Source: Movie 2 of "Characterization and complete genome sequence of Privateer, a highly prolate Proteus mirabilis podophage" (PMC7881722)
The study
The authors isolate a bacteriophage, Privateer, from wastewater activated sludge using P. mirabilis strain ATCC 35659 as host. They characterise its particles, growth, host range, genome and proteins.

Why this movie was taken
It is part of the description of the infection in its host, as a single-cell companion to bulk culture measurements. It is the second of three similar movies, each following one individual cell. P. mirabilis was infected at a multiplicity of infection of 3, and samples were placed on a slide under a coverslip and watched between 60 and 80 min after infection; the exact minute for this cell is not given. Single panel, greyscale transmitted light (appears to be phase contrast; the paper does not say), 100x oil immersion, inverted microscope, no fluorescent marker mentioned. The number at lower left is a clock, taken to be seconds, running from 0 to 19; 81 frames, so about 4 per second if evenly spaced. Scale bar 5 µm.

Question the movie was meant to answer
Does the appearance of an individual infected cell change during this period, and if so how and when?

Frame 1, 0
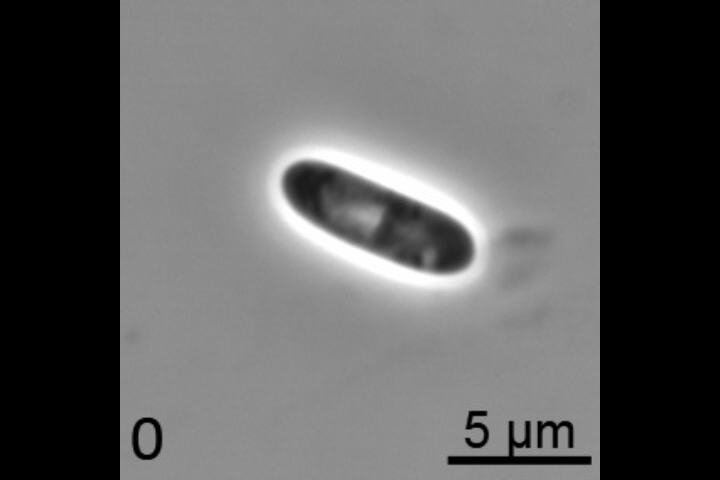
This is a single *Proteus mirabilis*, a Gram-negative rod whose inner membrane holds in a crowded, pressurised cytoplasm while the peptidoglycan wall and outer membrane bear the load. A lytic phage such as Privateer injects its DNA and turns host ribosomes and metabolism over to making new virions. In well-studied tailed phages, holins then permeabilise the inner membrane at a set time, endolysins cut the peptidoglycan, and spanins disrupt the outer membrane, so turgor drives the contents out. At three phages per cell, about 95% of cells should be infected if adsorption is efficient. The movie asks whether this one visibly changes over 19 seconds, late in infection.

For now the envelope is holding: the cell is a smooth, round-ended rod, still strongly dark against its surroundings, so it retains its dense protein and ribosomes. At roughly 7 by 2 µm it is stout for this species, which may reflect swelling or wall weakening, though there is no earlier frame to compare. Its cytoplasm is uneven, dense at the poles and across a band near mid-cell, with paler regions between. Those are probably DNA-rich or ribosome-poor zones, perhaps reorganised by phage replication, but without a DNA or phage label I cannot distinguish these from vacuole-like spaces or retracted cytoplasm.

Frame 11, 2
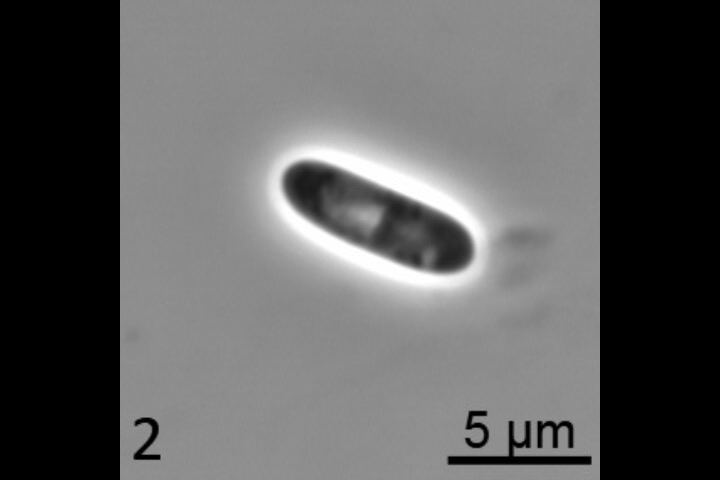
The cell is still intact and holding its contents: over these two seconds its outline, its density and the pattern inside it do not visibly change. If any envelope step of lysis has begun, it has not yet let out enough protein and ribosomes to lighten the cell or weakened the wall enough to let it bulge.

The pale regions and the dense mid-cell band stay in place, so they are persistent compartments of the cytoplasm rather than passing fluctuations. That fits a large DNA mass or a vacuole-like space equally well. The cell also neither swims nor wobbles, although *P. mirabilis* is usually motile. It is probably stuck to the glass or pinned under the coverslip, but lost flagellar drive is possible too. In other phages, holins collapse the proton motive force that powers flagella shortly before lysis, so stillness alone cannot show whether that step has happened here.

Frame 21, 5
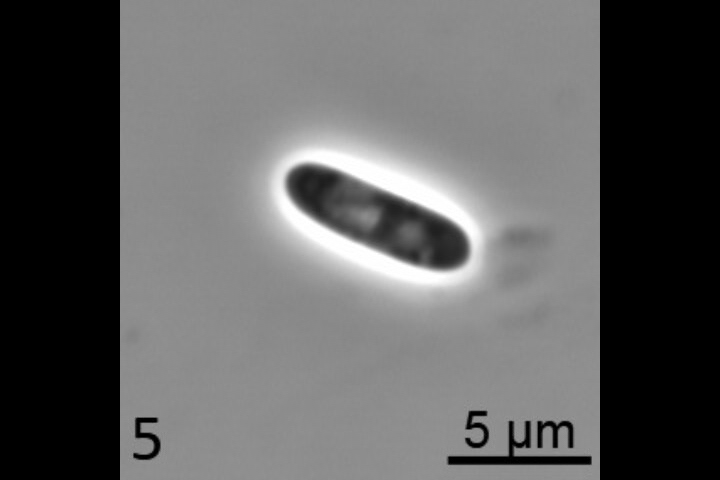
The cell has begun to shrink, the first visible change in its mechanical state. From about clock 3 both poles draw inward, shortening it by roughly 4%, and its width falls more, by about 9%, while debris nearby stays put. The small pale spot near the far pole moves inward with the wall, so the contents are being compressed and not only the outline redrawn, although a small focus change could contribute. Bacterial walls are held stretched by turgor, so the likeliest reading is that the inner membrane is leaking ions and small solutes, turgor is falling and the wall is recoiling elastically. Pressure loads a rod's girth about twice as heavily as its length, so the larger recoil in width is plausible. A phage holin or pinholin could cause this, but no lysis protein is seen here.

The cytoplasm stays dark and the outline smooth, so most protein and ribosomes remain inside and the wall has not visibly given way. Its contents also rearrange: the large pale zone dims, while the one across the mid-cell band becomes rounder and clearer. These zones are therefore less fixed than they looked, perhaps redistributing as water and solutes leave.

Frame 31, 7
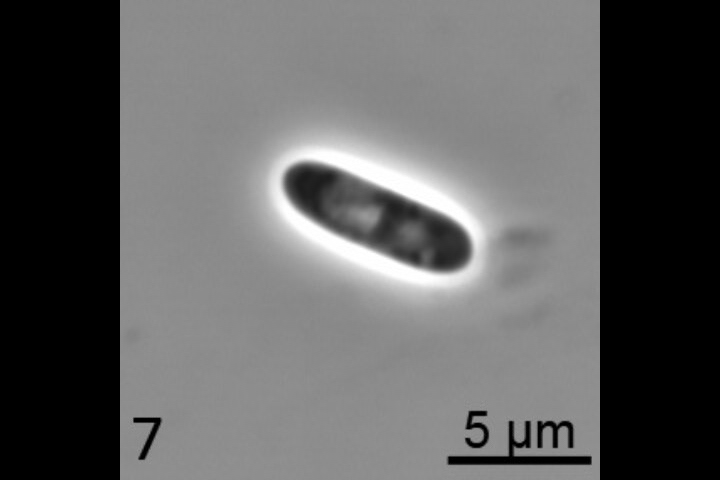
The cell stops shrinking and begins to expand again. It holds its reduced size until about clock 6, then both poles move outward by 2-3% of its length and its width grows by about 5%, regaining roughly two-thirds of the lost length and half of the lost width. Because the ends and flanks move apart, drift cannot explain this, though a small focus change could contribute.

The earlier contraction was therefore not a simple one-way deflation. One possibility is that the inner membrane became leaky to small solutes and the wall recoiled. Endolysin may now be cutting peptidoglycan, so the softened wall stretches under the remaining osmotic pressure from trapped macromolecules and their counter-ions. Partial recovery of turgor in a still-stiff wall would look the same, and neither wall cutting nor solute flow is visible here.

The cell stays smooth and dark with no local bulge, so the envelope still confines most of its protein and ribosomes. The pale zones keep their arrangement, so no large-scale mixing accompanies the expansion.

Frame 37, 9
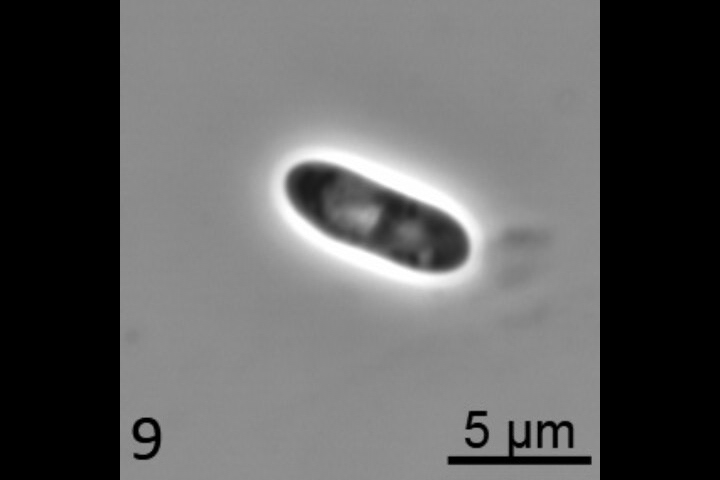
The cell is now losing its rod proportions: it shortens by about 3% while widening by roughly 10%, so the swelling that began at clock 6 continues, but across the cell instead of along it. Its projected area keeps rising, nearly to its starting value, and it is now slightly wider than at clock 0. The widening is uneven. The flank of the half with the large pale zone pushes out most, by about 0.15 µm, roughly twice as far as elsewhere, and mid-cell widens least, leaving a faint waist.

Loss of turgor would shrink both dimensions, and a focus change should not shorten the outline while widening it. Shortening with swelling instead fits peptidoglycan losing the stiffness that keeps a pressurised cell a rod, as expected if phage endolysin is cutting it. In phage lambda, infected cells whose wall is degraded but whose outer membrane holds turn from rod to sphere (PMC10865782). The bulging flank is probably where the wall is weakest; the waist lies near the dense mid-cell band, though no septum is visible.

The cytoplasm is still dark and the pale zones keep their arrangement. The envelope therefore still holds most of the protein and ribosomes, and lysis in the sense of bulk release has not happened.

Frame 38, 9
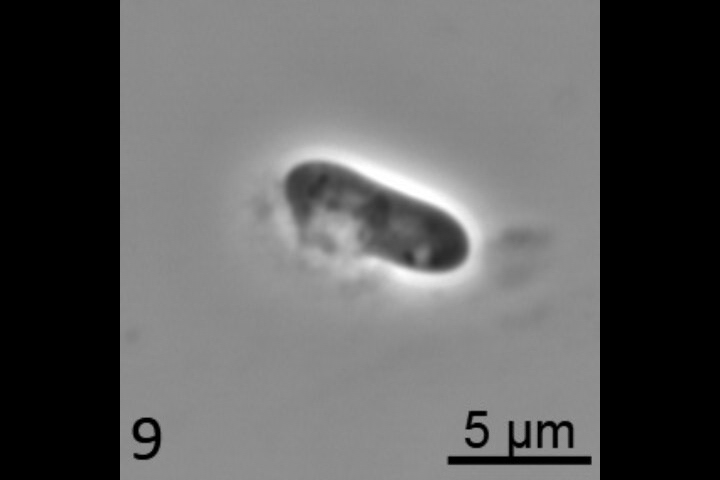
The cell bursts: within the same clock second, its envelope opens along the flank of the half holding the large pale zone, the flank that had just bulged most, and cytoplasm spills out as cloudy clumps. Inner membrane, wall and outer membrane must all have failed there. The gap spans roughly 2 µm between the pole and mid-cell, while the opposite flank and both end caps keep their shape, so the wall fails locally rather than dissolving everywhere.

So sudden an outflow indicates that substantial pressure remained, so the shrinking at clock 5 was only a partial loss of turgor or had since been reversed. A bulge followed by a tear at the same place supports a wall weakened under load, probably by phage endolysin, until a flaw grew critical; spanins may have removed the outer membrane, but neither is visible. Most lambda-infected cells rupture at a pole instead, where the holin forms its lesions (PMC10865782), so this flank site is not the lambda pattern. The half beside the breach has already paled, whereas the far pole stays dense, as expected if contents drain through one opening. Progeny virions are probably escaping too, but they are too small to resolve.

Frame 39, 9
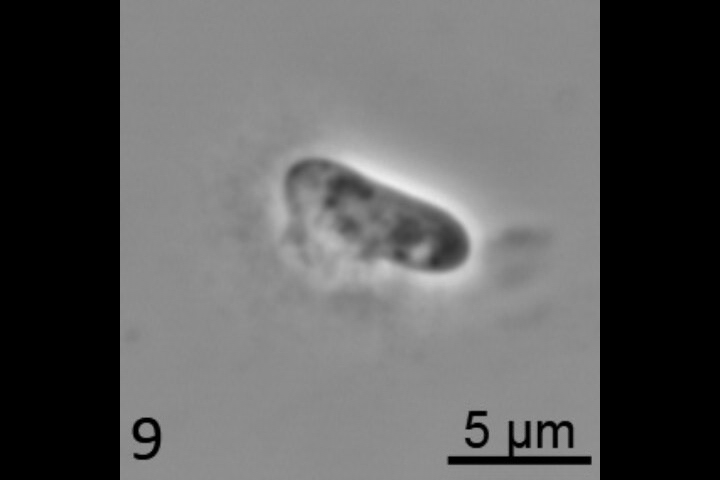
The cell is emptying through the breach, and the pole nearest the tear drains first. In a fraction of a second that end cap has paled to a thin dark rim, so its envelope remains as a curved shell after much of the protein and ribosomes has left. Its edge beside the tear now trails outward, probably a wall flap pushed by the outflow. Outside, the escaped material thins into a wider haze, as expected for a jet that mixes and then diffuses.

Loss is uneven. The far pole stays dense, probably because its contents must travel the cell's length to the opening. The mid-cell band, among the densest parts of the intact cell, has broken up, while dark clumps now stand out along the intact flank and where the round pale zone had been. Dense, fluid cytoplasm apparently leaves faster than material that is cohesive or tethered, perhaps condensed DNA with bound protein or membrane-attached aggregates; phage assemblies are possible but unidentifiable. The pale spot near the far pole persists, so flow has not yet mixed that end.

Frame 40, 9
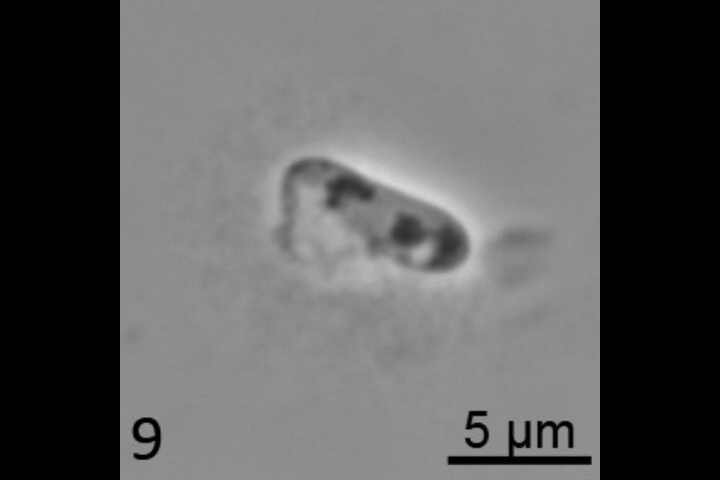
Draining has now reached the far half, leaving a torn envelope around a few cohesive bodies. The near half is almost as pale as the medium, and the region between mid-cell and the intact flank has thinned to an even grey, either residual cytoplasm or the envelope above and below seen face-on. Much of the soluble protein and free ribosomes has probably left. The small mid-cell clump is gone, flushed out or dispersed. The shell keeps its length, so the surviving wall holds its shape with little or no turgor.

Three dense masses stay: a curved one against the intact flank, a rounded one just under 1 µm across, and the far polar cap. The rounded body lies where the round pale zone was before the burst, and the curved one lies beside the large pale zone. What looked pale against crowded cytoplasm now looks dark against the medium, partly because its surroundings cleared. In *E. coli* the nucleoid is less refractile than the cytoplasm around it (PMC11205073), so these two bodies are probably DNA-rich material, condensed with protein or packed with phage assemblies, rather than vacuoles. The polar cap was dense cytoplasm already and may simply drain later. The small pale spot beside it stays bright as its surroundings empty, so it alone still fits a vacuole-like space.

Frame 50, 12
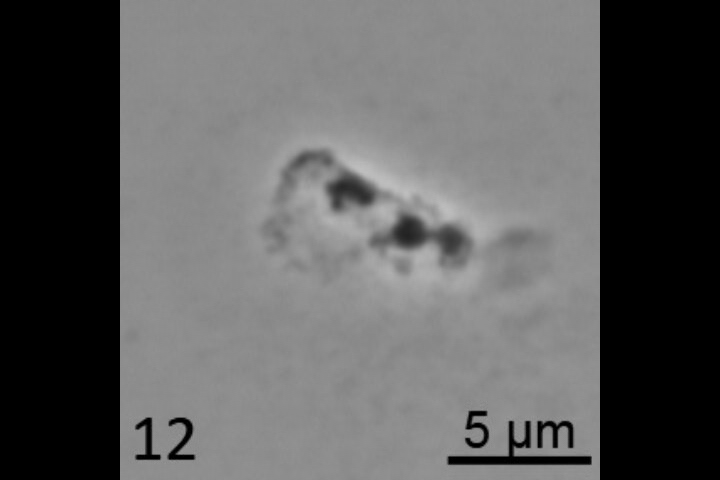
The envelope itself is now coming apart: the far half opens too, and the rest of the shell breaks up. By clock 10 the wall beside the pale spot has gone, joining that space to the medium, and the opposite flank parts near the end cap. The even grey inside that flank holds steady for about a second, then clears by clock 11 only as the once-smooth flank becomes a thin strand, which frays into small beads. Freely draining protein would have left sooner, so the grey was probably envelope seen face-on, or cytoplasm still held behind membrane. The near end cap turns ragged and splays outward more slowly.

This corrects my view that failure was only local: the breach came first, but weakening was widespread. With turgor probably gone, continued peptidoglycan digestion, most likely by phage endolysin, fits better than tearing alone. The beads may be membrane rounding into vesicles once its wall support is lost, though I cannot tell which membrane.

The curved and rounded bodies keep their size and barely move, but the far polar mass loses about two-fifths of its dense area, as expected if it is mostly leftover cytoplasm. A thin bridge links it to the rounded body, which supports cohesive material, possibly condensed DNA with protein.

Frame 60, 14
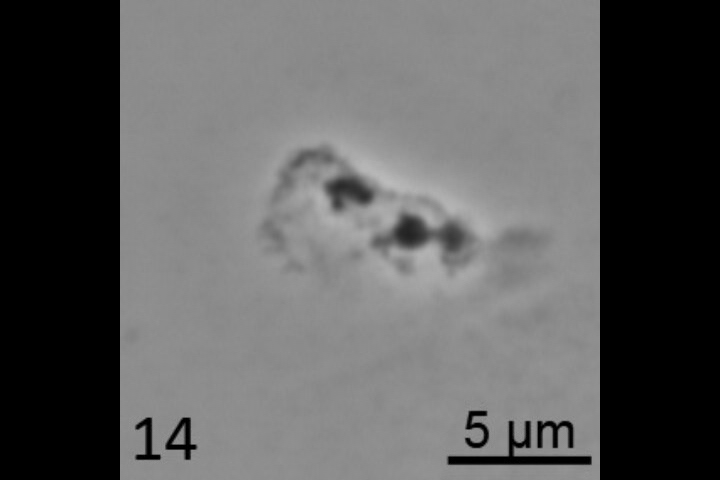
The breakdown has slowed sharply: the burst took a fraction of a second, but over these two seconds the remnant only loosens. With turgor gone, no pressure drives contents out, so what continues is probably slow wall digestion, membrane relaxation and diffusion. The near end cap keeps its curve but becomes more ragged and beaded, as expected of an envelope losing its stiff peptidoglycan support. On the formerly intact flank, the frayed piece beside the rounded body now forms a thin, outward-bowed arc running to the far pole. I called this fragmentation into beads, but at least part of it is still a continuous, flexible strand.

The curved mass and rounded body barely change, while the far polar mass pales slightly and its edge grows irregular, so it is probably still shedding material. The bridge between it and the rounded body persists. Two seconds in open medium without dispersing argues that these bodies are cohesive, not merely trapped cytoplasm, though their composition remains unknown.

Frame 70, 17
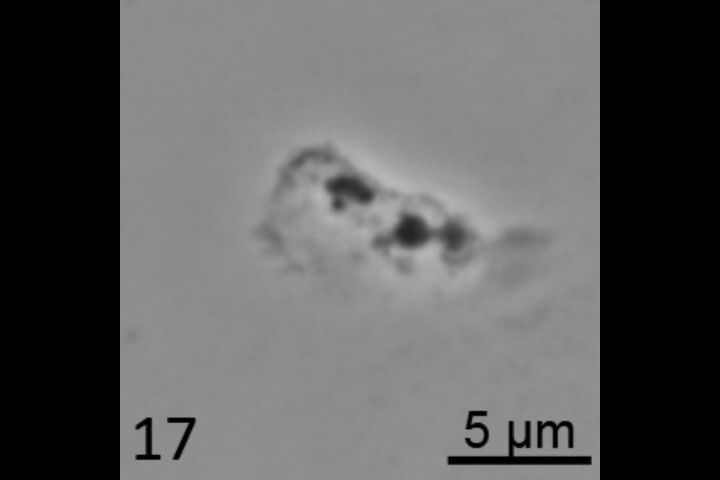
The lysed cell has nearly reached a resting state, with only slight loosening of the envelope over about two to three seconds. The lower edge of the near end cap, beside the original breach, creeps outward by roughly 0.1-0.2 µm, as expected of a limp flap with no turgor or continuous wall to hold its curve. The rest of that cap and the thin arc on the opposite flank persist. Ongoing wall digestion, which I proposed earlier, is therefore hard to see now: endolysin may have diluted into the medium, or what remains may be mostly membrane.

The curved mass thins slightly where a small lobe joins it, so it is probably loosening or slowly shedding material. The rounded body and its bridge to the polar mass hardly change. A free 1 µm particle in water should wander visibly by Brownian motion in this time, so the rounded body is probably tethered to envelope remnants or stuck to the glass.

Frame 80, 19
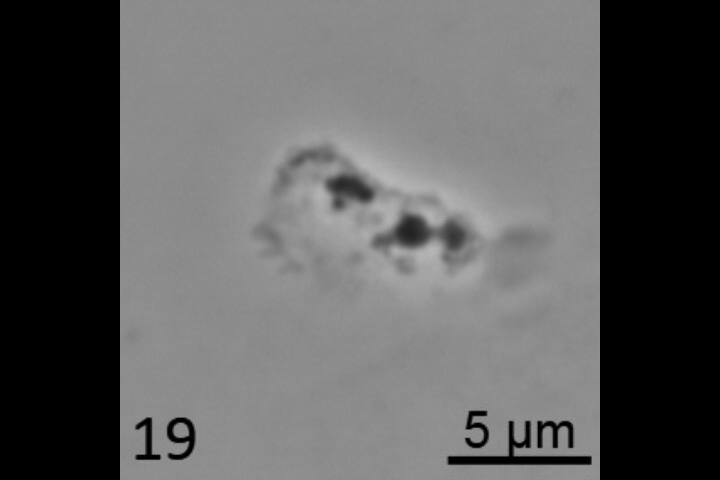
The lysed cell is now at rest: from clock 17 to 19 the end cap, the flap beside the breach, the thin arc and the three dense bodies keep their shape and place. With no turgor left to drive flow, any remaining wall digestion is too slow to see. The curved mass thins no further, so the shedding I suggested at clock 17 has stopped or was only slight.

A faint haze persists along the breached flank. Free protein would diffuse out of such a small region in well under a second, and single virions within seconds, so this haze is probably tethered DNA or membrane fragments rather than freshly released cytoplasm.

This infected cell therefore did change: it shrank from about clock 3, re-expanded from clock 6, became shorter but wider, burst within clock 9 on the flank that had bulged, and was largely dismantled by clock 12. That course fits a wall weakened before sudden rupture, as expected for phage endolysin, although no lysis protein or virion was seen directly.

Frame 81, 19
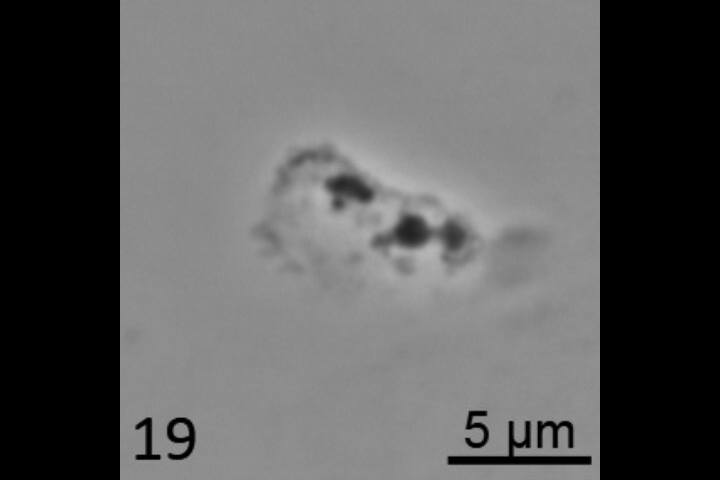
The lysed cell stays at rest: over this last fraction of a second, the end cap, the thin arc and the three dense bodies keep their shape and place. The faint material along the breached flank varies only slightly, no more than expected from flicker or the thermal jiggling of loose, tethered fragments. Nothing suggests renewed outflow, as expected once turgor is gone and the soluble contents have dispersed.

So short an interval cannot show whether slow wall digestion continues. It also adds little about the dense bodies: their stillness fits attachment to the glass or to envelope remnants, while their lasting shape since the burst remains the better evidence that they are cohesive. Whether they contain DNA, aggregated protein or unreleased phage would need a DNA stain or labelled virions.

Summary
The *Proteus mirabilis* envelope normally balances turgor: the inner membrane retains the cytoplasm while peptidoglycan and outer membrane bear the load. In other tailed phages, holin, endolysin and spanin proteins breach these layers in turn. Here the cell stayed a dense, intact rod until about clock 3. It then shrank by roughly 4% in length and 9-10% in width, and re-expanded from clock 6. From about clock 7 it shortened again while its width grew by about 10%, with one flank bulging slightly. This probably reflects falling turgor followed by wall softening, though focus may contribute to the first phase.

Within clock 9 the bulging flank tore open and cytoplasm poured out. The near half emptied first, then much of the far half, in under a second, so the cell was still pressurised. By clock 12 the envelope had largely come apart, suggesting wall weakening beyond the tear, probably by endolysin. Between clocks 12 and 17 the remnants loosened slowly, leaving ragged envelope and three dense bodies that were essentially still by clock 19. No lysis protein or virion was visible.

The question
Yes, this infected cell changed profoundly: it lysed. The movie answers clearly for this cell. Clocks 0 and 7 show an intact, dense rod with only modest changes in size; the clock 9 frames show the flank torn and contents escaping; clocks 14 and 19 show the remnant. The rupture took a fraction of a second, and about three seconds dismantled most of the cell.

For the population the answer is partial. The exact minute after infection is unknown, so lysis can be placed only somewhere in the 60-80 min window. The two companion movies also show cells lysing, but three cells, perhaps chosen because they lysed, cannot give the spread of timing. None is an uninfected control, so phage causation is well supported by context but not shown here.

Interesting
First, the cell contracted, then swelled sideways and bulged where it would burst. This could mark membrane leakage followed by wall softening; in lambda, the inner membrane becomes permeable to a small dye about 13 s before rupture (PMC10865782). I am fairly confident of the swelling, since the cell shortened as it widened, and one companion cell widened by about 16% before bursting. I am less sure of the contraction, which neither companion showed. Membrane-potential dye with focus-locked imaging of many infected and uninfected cells would test it.

Second, the tear opened on a flank, whereas most lambda-infected cells rupture at a pole (PMC10865782), and the cell rounded only slightly first. In lambda, spanin mutants leave spherical cells held by the outer membrane, so here the outer membrane probably failed promptly. I am sure of the site, but only moderately of the mechanism. Deleting Privateer's candidate spanin and endolysin genes, or expressing them in uninfected cells, would test it.

Third, three dense bodies outlasted the outflow by about ten seconds, and the rounded one lies exactly where a round pale zone sat in the intact cell. Both companion cells likewise left dark masses where pale zones had been. Nucleoids are less refractile than the surrounding cytoplasm (PMC11205073), so the pale zones were probably DNA-rich, cohesive material rather than vacuoles, though contrast in a thick, refractile cell is hard to read. I am confident they persist, but not of their composition. DNA stain, labelled capsid protein, DNase treatment and electron microscopy of lysed cells would distinguish these.

